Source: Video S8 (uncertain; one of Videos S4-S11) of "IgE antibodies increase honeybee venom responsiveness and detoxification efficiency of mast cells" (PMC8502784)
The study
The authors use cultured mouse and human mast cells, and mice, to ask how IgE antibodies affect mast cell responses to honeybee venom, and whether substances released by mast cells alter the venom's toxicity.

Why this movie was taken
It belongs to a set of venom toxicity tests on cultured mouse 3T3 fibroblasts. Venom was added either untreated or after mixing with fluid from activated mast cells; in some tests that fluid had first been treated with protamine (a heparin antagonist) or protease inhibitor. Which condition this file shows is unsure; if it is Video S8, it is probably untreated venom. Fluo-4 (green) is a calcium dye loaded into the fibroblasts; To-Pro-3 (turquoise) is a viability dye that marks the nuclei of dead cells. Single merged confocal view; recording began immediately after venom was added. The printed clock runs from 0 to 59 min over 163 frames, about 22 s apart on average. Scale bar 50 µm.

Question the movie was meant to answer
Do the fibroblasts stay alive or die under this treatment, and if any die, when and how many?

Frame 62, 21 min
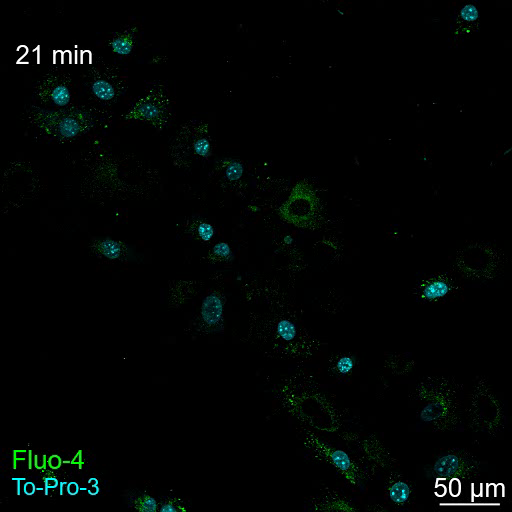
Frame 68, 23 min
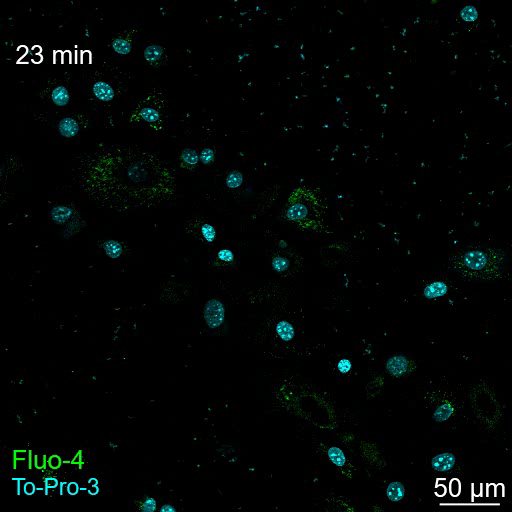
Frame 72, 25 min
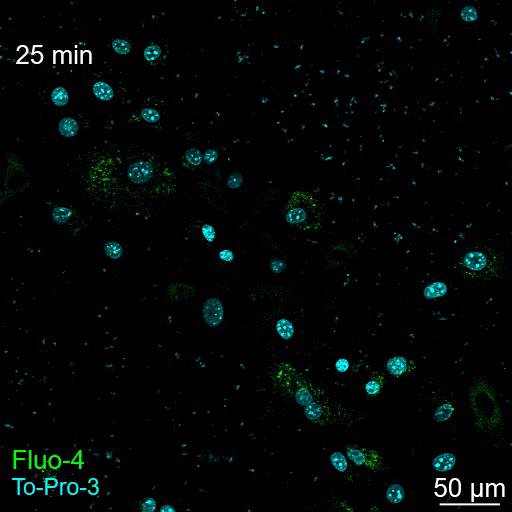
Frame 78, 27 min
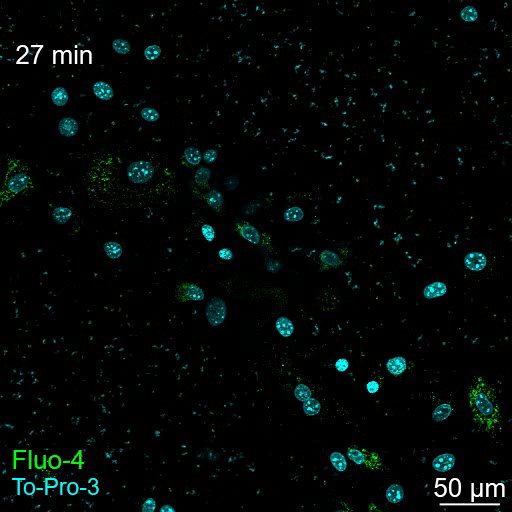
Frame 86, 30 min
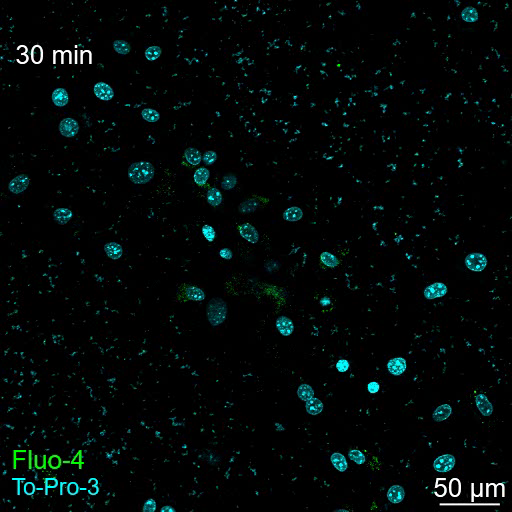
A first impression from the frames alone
A population of small To-Pro-3-positive particles appears around the lysis wave, multiplies for about ten minutes and persists. Seen: the open areas are almost free of particles at frame 61, a few short rods or commas are visible at frame 65, there are many by frames 68-75, and the field is densely covered by about frame 88-98. Many lie more than a cell diameter from any fibroblast. Two readings compete. Nucleic acid from lysed cells may be condensed by a cationic partner such as protamine (inference). Or a common cause may bring both: complexes already in the mixture (for example polycation with heparin, mast cell material or venom) may settle onto the dish at about 20 minutes and deliver or accompany the toxin. To-Pro-3 is cationic and might also associate with other polyanions, so its signal alone does not prove DNA. Bacteria permeabilised by melittin are a further, less likely option because of their shape. Lysis begins slightly before visible particles, which favours release but does not exclude smaller unseen complexes.

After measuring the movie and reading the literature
Stained particles cover dish after protamine-venom cell death
In one movie, as fibroblasts burst under bee venom mixed with protamine-treated mast cell fluid, the empty dish around them became covered over about ten minutes with tiny particles that take up a DNA/RNA dye; what they are made of was not tested, but clumps of protamine with material spilled from dead cells are the likeliest reading.

Untested first: nobody has shown what the particles contain or what makes them. No cell-free well, nuclease or heparinase test exists, and the movies cannot supply one. The nearest printed control leans against the simple account: venom plus protamine without mast cell fluid killed nearly all cells in Figure S4B with no obvious particles, although the picture is too coarse to exclude them.

The particles themselves are real. For 20 minutes the open dish is almost empty. After the fibroblasts begin to lyse, small To-Pro-3-positive specks appear, rise more than a hundredfold in density, and level off by about frame 100-105. They are mostly 2.5-5 um long, partly mobile at first, then fixed, and become irregular clumps. There was no drift or frame repetition.

The condition can be named. The file is Video S6, not S8: its field matches the protamine row of Figure 4D, and files sm3-sm13 run in order as Videos S1-S11. The venom had been mixed with protamine-treated fluid from venom-stimulated mouse mast cells, leaving about 10 ug/ml protamine in a poly-D-lysine-coated well.

The likeliest reading, about 50%, is that dying cells spill RNA and some DNA, which protamine condenses. Across six movies, a dense carpet forms in one. Some particles form in 2 of 2 movies with protamine and death, but the second (sm12, a different mast cell fluid) is about ninefold weaker. No carpet forms in 2 of 2 movies with death and no protamine, though sm9 rises slightly late, or in 2 of 2 without death. Fluid plus protamine with living cells shows none in Figure S4A. Median onset is frame 67 for 41 nuclei and 85 for 582 particles, but the first specks follow the first dead nucleus by only one to two minutes.

Particles do not radiate from dead nuclei: they are denser away from cells, appear no later there, and the two sides differ by about four frames. Formation in mixed medium followed by settling fits, but is inference.

Also against: in sm12 most cells die within minutes, yet particles stay sparse and rise mainly after 25 minutes, and its small objects are greener than those here. Mast cell heparin or granule protein may be a required partner (about 30%). Toxin delivery by particles is not needed, since sm10 shows abrupt delayed lysis without them. Bacteria are unlikely.

The paper displays the particles in Figure 4D without mentioning them. Protamine condensation of DNA, RNA and heparin is known in purified mixtures; the nearest paper opened is PMC12490016 (also 37, 38). What remains new is the setting. The practical caution is modest: area-based To-Pro-3 measures in such wells could count deposits as death.

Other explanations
1. Ternary complexes of protamine, mast cell heparin or granule proteins, and cell-derived material: about 30%. For: possible absence in Fig. S4B without mast cell fluid; the two protamine movies used different fluids and differ about ninefold. Against: nothing identifies heparin in the particles.
2. Preformed complexes in the mixture (protamine with heparin, venom or granules) that settle at about 20 min and coincide with, or deliver, lysis: about 10%. For: early particles are mobile then fixed; onset is uniform; first specks follow first death by only 1-2 min; unstained complexes would be unseen. Against: fluid plus protamine gives no visible particles in 60 min with live cells (Fig. S4A; but no venom there, and fluid from DNP-HSA-activated cells). Not needed for delayed lysis: sm10 lyses abruptly at about 28-30 min with no particles. The decisive control, the full mixture without cells, is missing.
3. Bacteria made permeable by melittin: about 3%. For: rod or comma shapes at first. Against: no lawn of rods in the brightfield image at 0 min (low resolution), irregular clumps later, absence in other venom movies.
4. Cell fragments or organelles shed on lysis: about 4%. Against: no carpet in 2 of 2 lysis movies without protamine; highest density far from cells. May explain the few objects in sm9 and the early ones in sm12.
5. Focus, drift, bleaching or display artefact: about 1%.

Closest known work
Nearest, PMC12490016 (opened, passages): protamine with short dsDNA forms solid aggregated clusters at physiological salt, with ssDNA or heparin droplets; heparin dissolves dsDNA aggregates. Same: microscopic protamine-polyanion solids. Differs: purified components, no dying cells. Left as new: only the setting, a deposit forming live beside lysing cells in a viability assay, with composition unproven.
PMC7470126 (opened, passages): protamine mixed with RNA spontaneously forms 20-1000 nm particles depending on ratio, concentration and salt. Differs: purified mRNA, smaller particles.
PMC12900541 (opened, passages): dying cells release nucleic acids that protamine-coated microparticles scavenge. Differs: pre-made beads, no in-dish condensation imaged.
PMC3834902 (abstract only): low-molecular-weight heparin/protamine microparticles of 0.5-3 um; similar size, no nucleic acid.
PMC5620603 (abstract only): protamine precipitates heparin.
PMC10880380 (abstract only): LL-37 complexes extracellular nucleic acids of fungal biofilm.
Six searches gave no hit showing protamine particles forming live around lysing cells; this is a limited search of open papers.

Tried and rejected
Spread from individual nuclei: not supported, onset is no later far from nuclei. A directional particle front: not supported beyond a 4-frame side difference; position explains 2.5% of variance. A fall in nuclear To-Pro-3 as particles form (dye competition): early-lysing nuclei stay at 112-121 through frames 75-110 and fall only later to 98, after particles have plateaued, so no support. Green-to-blue ratio as a test for Fluo-4 in particles: 0.81 against 0.96 in nuclei in the main movie, no extra green; but small objects in sm12 were greener (1.33 against 1.01), and in sm9 much greener (2.39), so the sm12 objects may not all be the same kind of particle. The brief's guess that this is Video S8: rejected.

